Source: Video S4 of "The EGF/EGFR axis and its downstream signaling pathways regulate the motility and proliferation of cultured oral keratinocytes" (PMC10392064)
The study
The authors grow primary keratinocytes from human oral mucosa without serum or feeder cells. They vary the growth supplements, silence receptors with siRNA, or add inhibitors of signalling proteins, then measure cell and colony motion from time-lapse films with optical-flow software and count cells to estimate population doubling time.

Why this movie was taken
It is one of a set of films comparing culture conditions. Here the cells are in basal medium with 1 ng/mL epidermal growth factor (EGF) plus 2 µM LY294002, an inhibitor of PI3K/Akt. Companion films show basal medium without EGF, with EGF alone, and with EGF plus other inhibitors. Single panel, phase contrast, no fluorescent marker: grey is the culture surface, and cells appear with bright edges. Taken with a 4x objective, one image every 15 min for 24 h; the inhibitor was added before filming began. No clock or scale bar is visible in the frames.

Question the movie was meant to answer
How do oral keratinocytes given EGF move, arrange themselves and change in number over a day when PI3K/Akt is inhibited?

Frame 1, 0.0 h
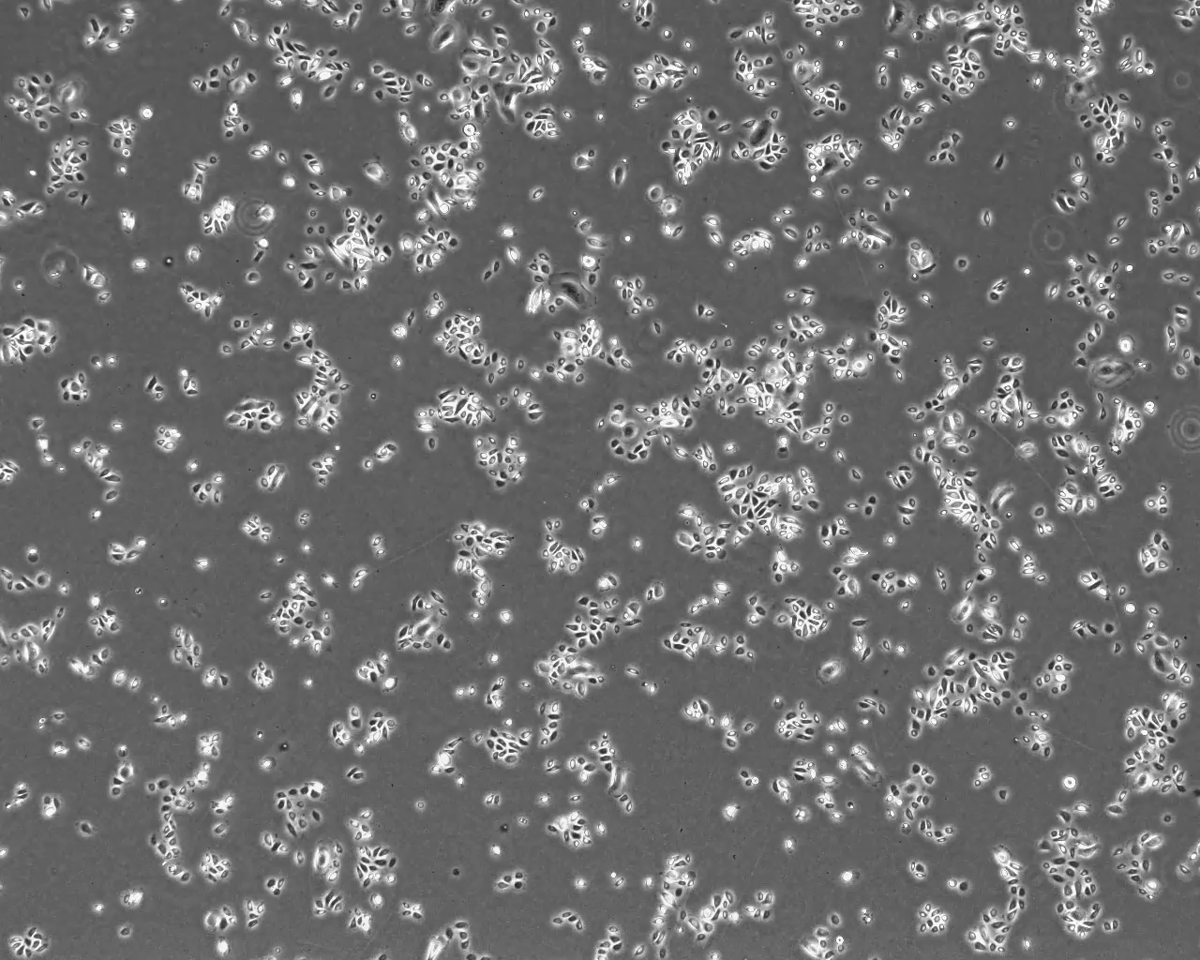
These are primary keratinocytes from human oral mucosa, the epithelial cells that in the tissue divide in the basal layer, then enlarge and flatten as they differentiate. EGF normally activates its receptor on these cells, which signals through the ERK cascade and through PI3K. PI3K makes the membrane lipid PIP3, which recruits Akt to support growth and survival and, in many cells, helps direct Rac-driven protrusion at the leading edge. LY294002 blocks the PI3K step, probably incompletely at 2 µM, and it also affects related kinases such as mTOR. The film therefore asks how much EGF-driven migration, colony organisation and proliferation persists when this branch is weakened.

The culture starts subconfluent: most cells sit in irregular islands of a few to several dozen, with singles and pairs between them and ample free surface to move into. Most are small, compact and polygonal to spindle-shaped, as expected of proliferative keratinocytes, and many within islands remain separated by narrow gaps, so contacts look loose rather than sealed. A few much larger, spread cells are probably differentiating. Scattered round, bright cells could be in mitosis, weakly attached or dying; one frame cannot separate these, nor show whether the islands arose by division or by aggregation.

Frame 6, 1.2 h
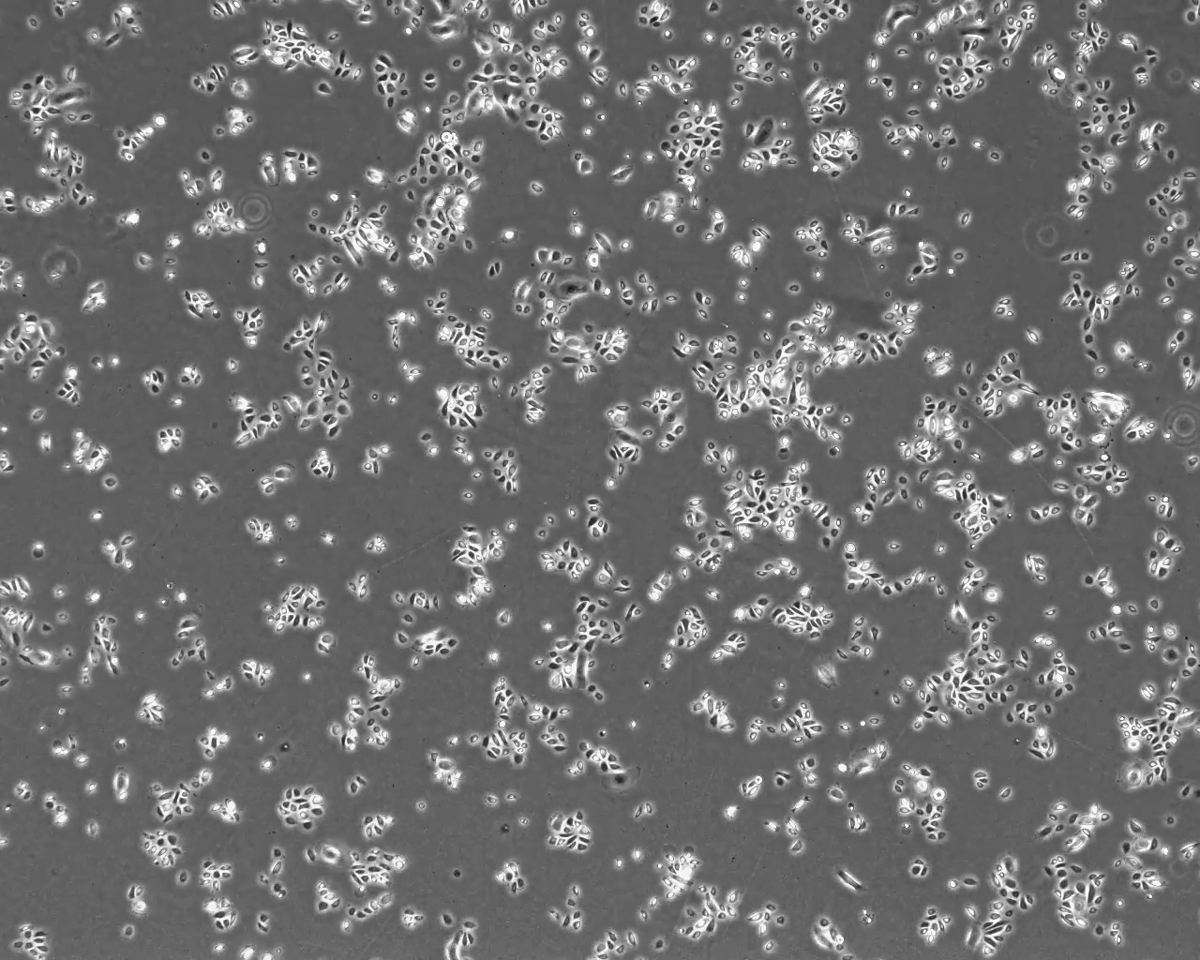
The keratinocytes are actively migrating: within 75 minutes many islands have changed outline, lost or gained members, or come into contact with neighbours, while fixed marks on the dish stay put, so this is cell movement rather than drift. Directions differ between neighbouring groups, with no shared front. In the lower right half, cells line up into a short chain beside a large island, while an elongated island above it gathers into a more compact cluster. Elsewhere a strand separates into rounded groups. Cells therefore appear to stay loosely linked while exchanging partners, which supports the earlier reading of weak contacts.

Division also continues: in a group at lower right, one small cell rounds up at 0.8 h, pinches at 1.0 h and gives two daughters by 1.2 h. Protrusion and traction clearly persist under 2 µM LY294002, probably through residual PI3K activity or EGF-driven ERK and other routes to Rac. At similar local density, movement is about 15–25% slower than in the EGF-only companion film but well above that in the film without EGF; these are single fields. Cell number shows no obvious change, as expected over so short a time.

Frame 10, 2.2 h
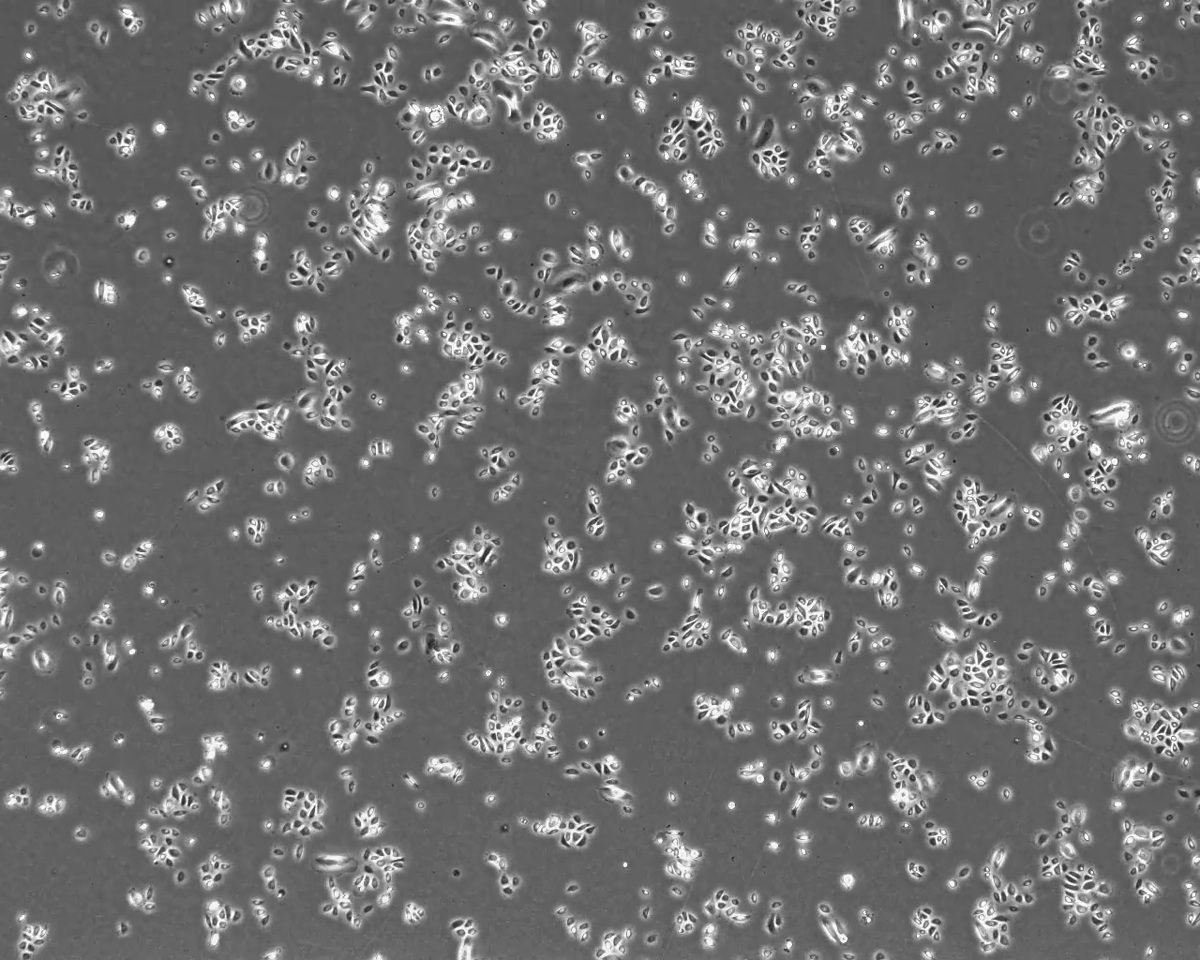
The small keratinocytes keep migrating and reshuffling their contacts, and links between islands now prove short-lived. In the lower right half, a string of cells leaves one island and nearly bridges to its neighbour by 1.8 h, then gathers into a separate small group by 2.2 h. The short chain noted earlier also breaks, its cells collecting into looser clusters, and the arm on the large central island pulls away as its own group. Meanwhile the biggest lower island stays together while its edge cells rearrange. Traction by individual cells probably competes with weak cadherin adhesion; low-calcium medium, common for keratinocytes, could contribute, but calcium is not stated here.

Some large, spread cells, such as the one at the right-hand island, hardly shift while small neighbours move around them, which fits, but does not prove, lower motility after differentiation. PI3K inhibition at this dose has not stopped movement or division over this interval: near the top, a round cell pinches at 1.5 h and its two daughters flatten and move apart by 2.2 h. Net growth is too small to see yet.

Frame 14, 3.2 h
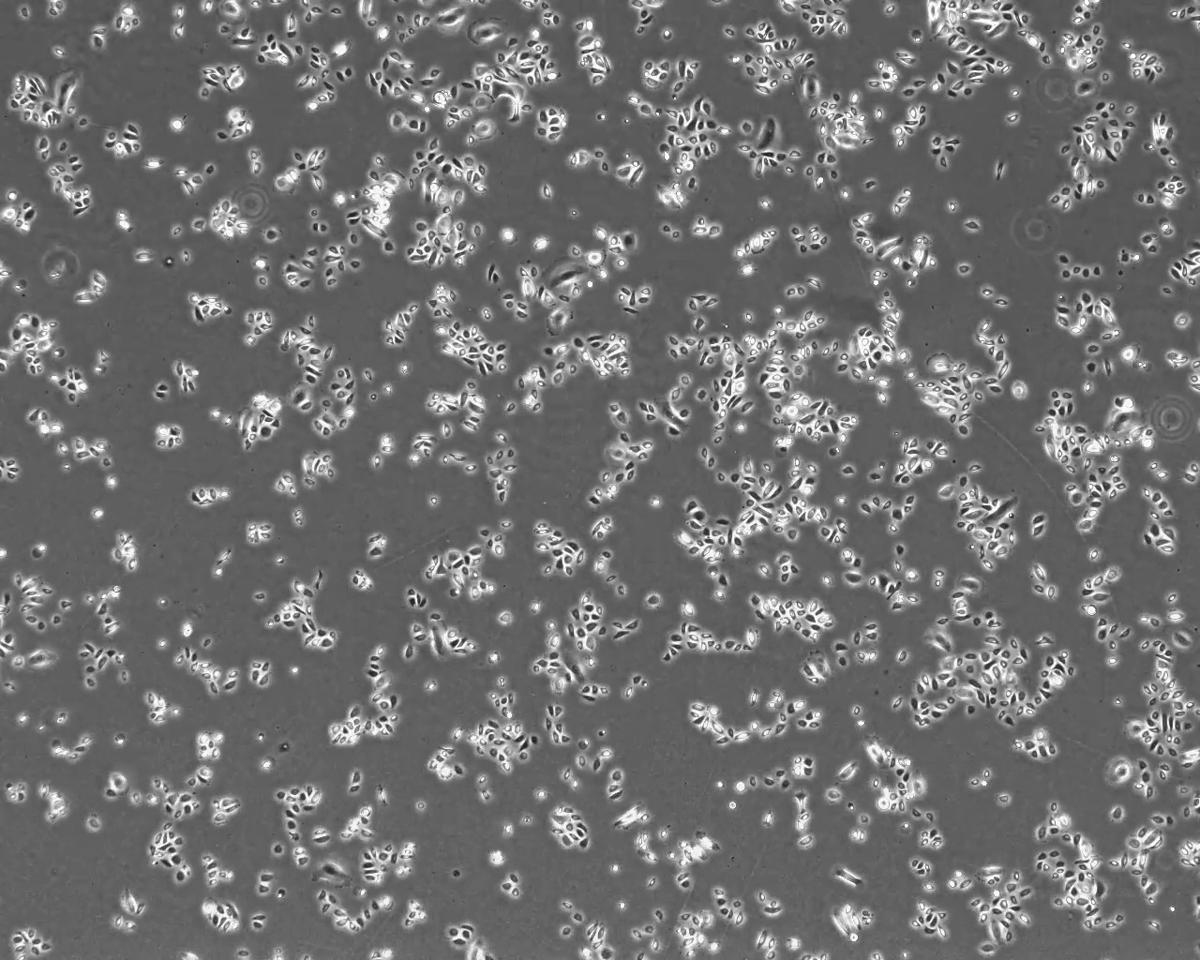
The small keratinocytes are now joining groups as well as leaving them, so islands fuse and split at the same time. The largest lower island spreads sideways and takes in its right-hand satellite by about 3 h, while the trailing cells below it stay only loosely linked and end as a separate group. Two clusters around the large cell at the right also connect, yet the big central island loosens and opens gaps. Random encounters between motile, weakly adhesive cells could explain this without a shared direction.

Large cells are less passive than I suggested: the one at the right-hand island changes from elongated to more compact, and another, on the island just left of it, extends a broad lamella with a ruffled edge. Such sheets usually need Rac-driven actin assembly, so this machinery probably still works at 2 µM LY294002, through residual PI3K activity or other inputs.

Island growth here comes mainly from merging, but cells also divide: in the right half, a lone round cell pinches at 2.5 h and two daughters have flattened beside each other by 2.8 h.

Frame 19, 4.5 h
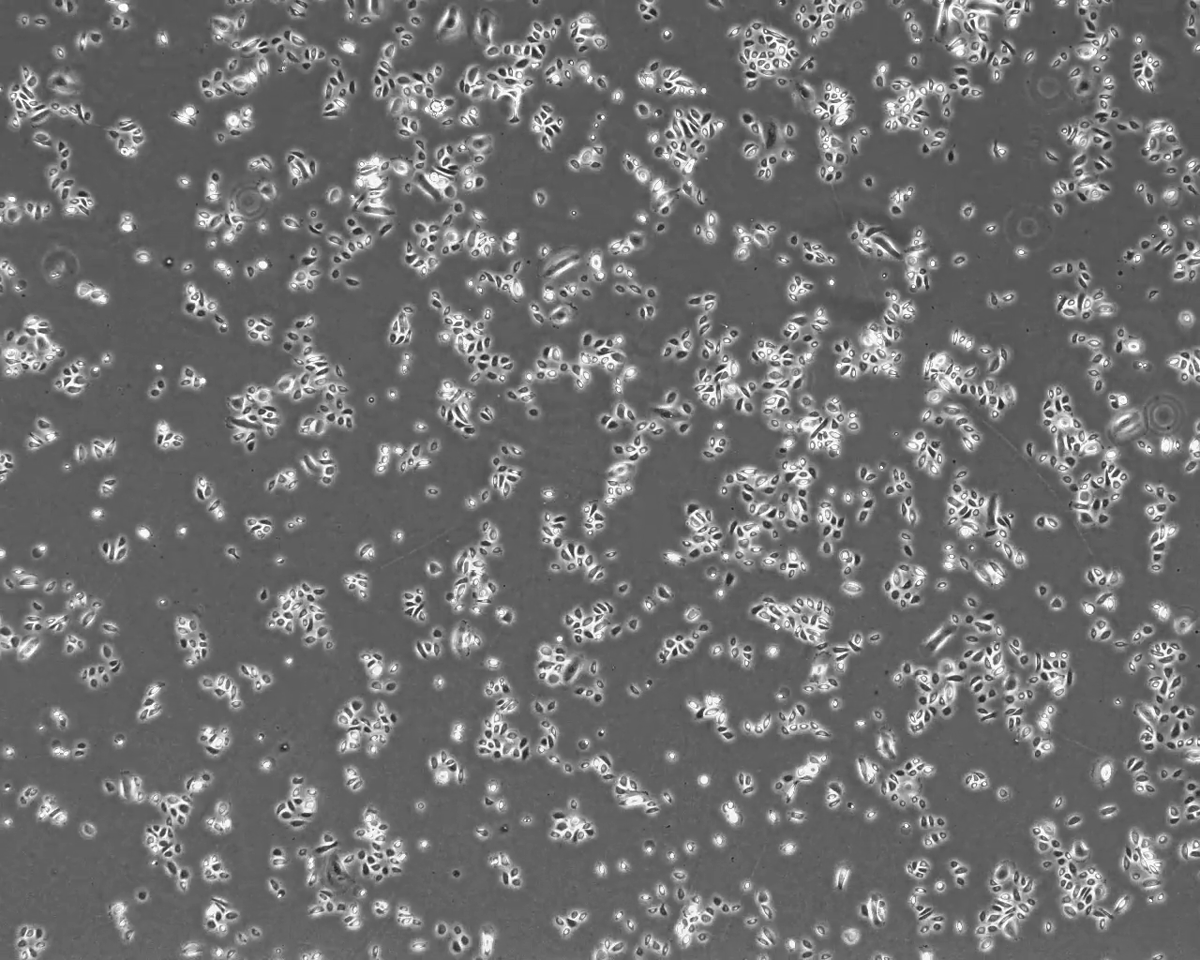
The keratinocytes keep trading contacts, but how long a group lasts varies with its form: compact islands persist while thin chains break. In the lower right half, the elongated island stays together throughout. Cells from the curved chain below it form a column reaching up toward it by 4.2 h; by 4.5 h the column has parted from the chain, leaving a cluster beneath the island, and the chain itself has a gap. A cell with many neighbours is probably held by several weak junctions, whereas a chain can fail at a single contact.

The big central island keeps loosening, and cells at its left end gather into a separate clump. Just below and right of it, scattered cells draw into a rounded cluster, and two groups in the left half nearly merge. Dispersal and gathering thus occur side by side, which favours local adhesion and traction over a dish-wide cue. Motility under 2 µM LY294002 shows no decline so far. Near the top, a cell that rounds up at 3.2 h appears as two small cells by 4.0 h, so division probably continues; any net growth is still small.

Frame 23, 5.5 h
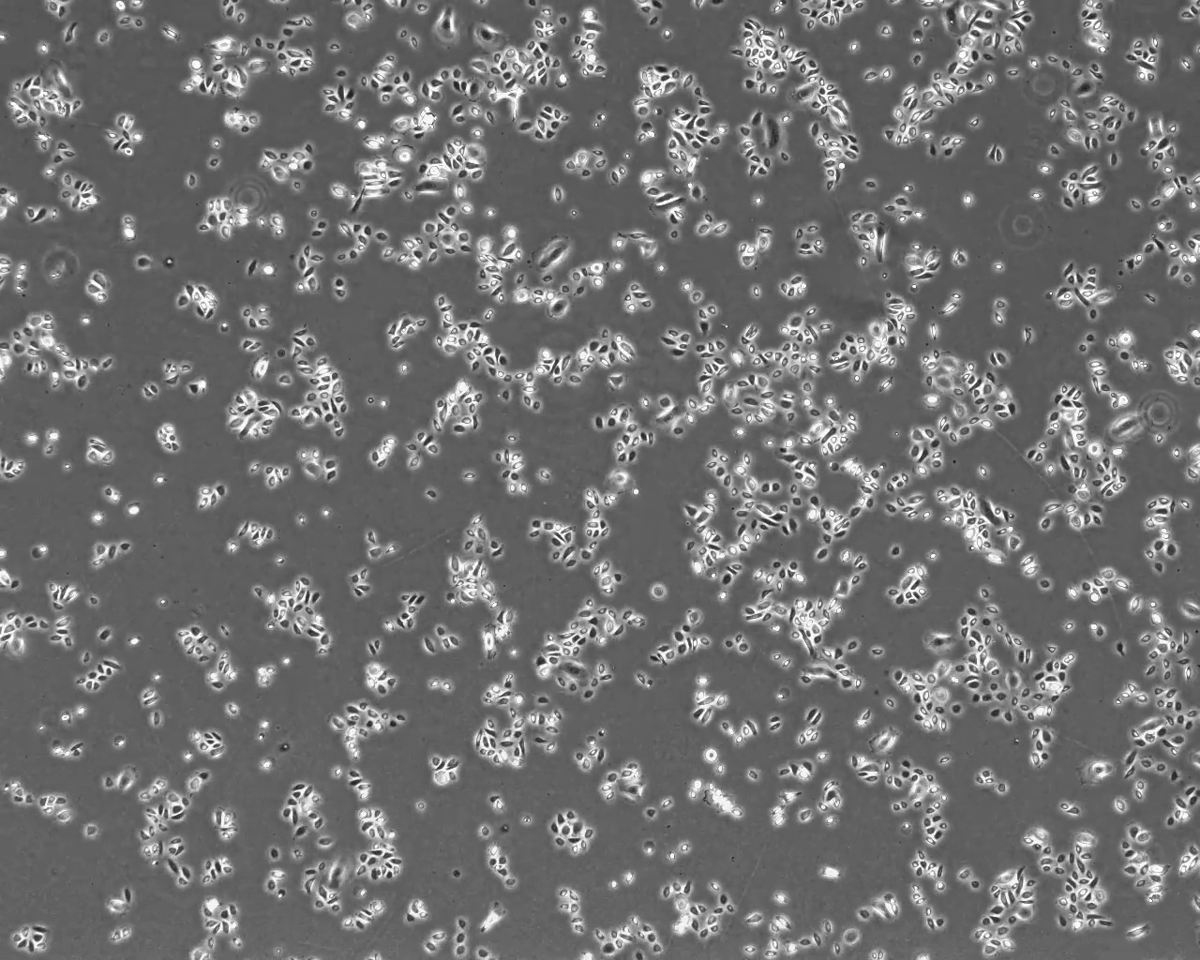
The keratinocytes are still trading contacts, and compact islands now prove only somewhat more durable than chains. The elongated island that I cited as persistent loosens from 4.8 h, stretches downward and by 5.5 h reaches the cluster beneath it, so my compact-versus-chain rule was too strong. The remaining curved chain meanwhile breaks into pairs and small groups. The largest lower island stays together while its members rearrange, perhaps because cells can swap partners without losing every contact.

Joining is also prominent. Near the top, a rounded island and its neighbour connect into a curved band, and two groups in the middle of the lower half merge. Cells right of the big central island nearly bridge to the next island, which draws out obliquely. Such bands may reflect cells pulling on neighbours, though individual crawling would also suffice.

Beside the largest lower island, a large spindle-shaped cell broadens and flattens, so spreading continues under 2 µM LY294002. Just left of centre, a cell round at 5.2 h is two stacked cells at 5.5 h, most simply a division.

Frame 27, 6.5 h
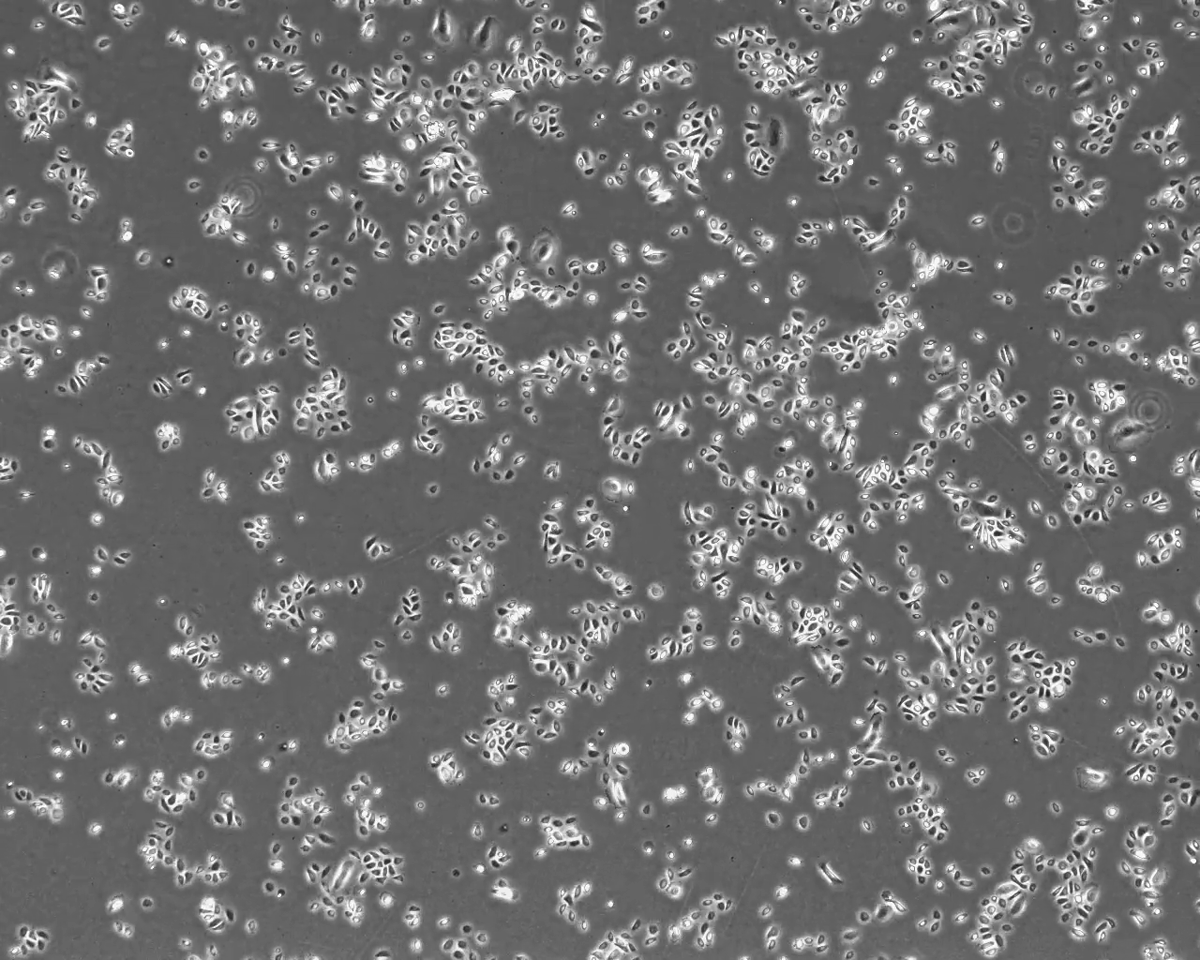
The keratinocytes are still remodelling their groups, and even the largest lower island now splits: by 6.5 h a gap separates its right arm from the main body, so its persistence was temporary. The curved band near the top also breaks, leaving a compact island and a smaller group that heads left. In the middle of the field, two groups join into an arc, and a chain from it nearly reaches the island below at 6.0 h before shortening again. Such reversals fit traction overcoming contacts that never mature into stable junctions.

A large, spread cell with a ruffled margin, left of the splitting island, narrows and elongates into a strand with smaller cells, so large cells too keep changing shape under 2 µM LY294002. Below centre, a round, bright cell appears to travel steadily left without visibly dividing. Cells dividing in this culture stay round for well under an hour, so weak attachment is likelier here than mitosis, though passive drift or active crawling could carry it. By 6 h the population has grown by roughly 8–15%, an increase that merging cannot supply.

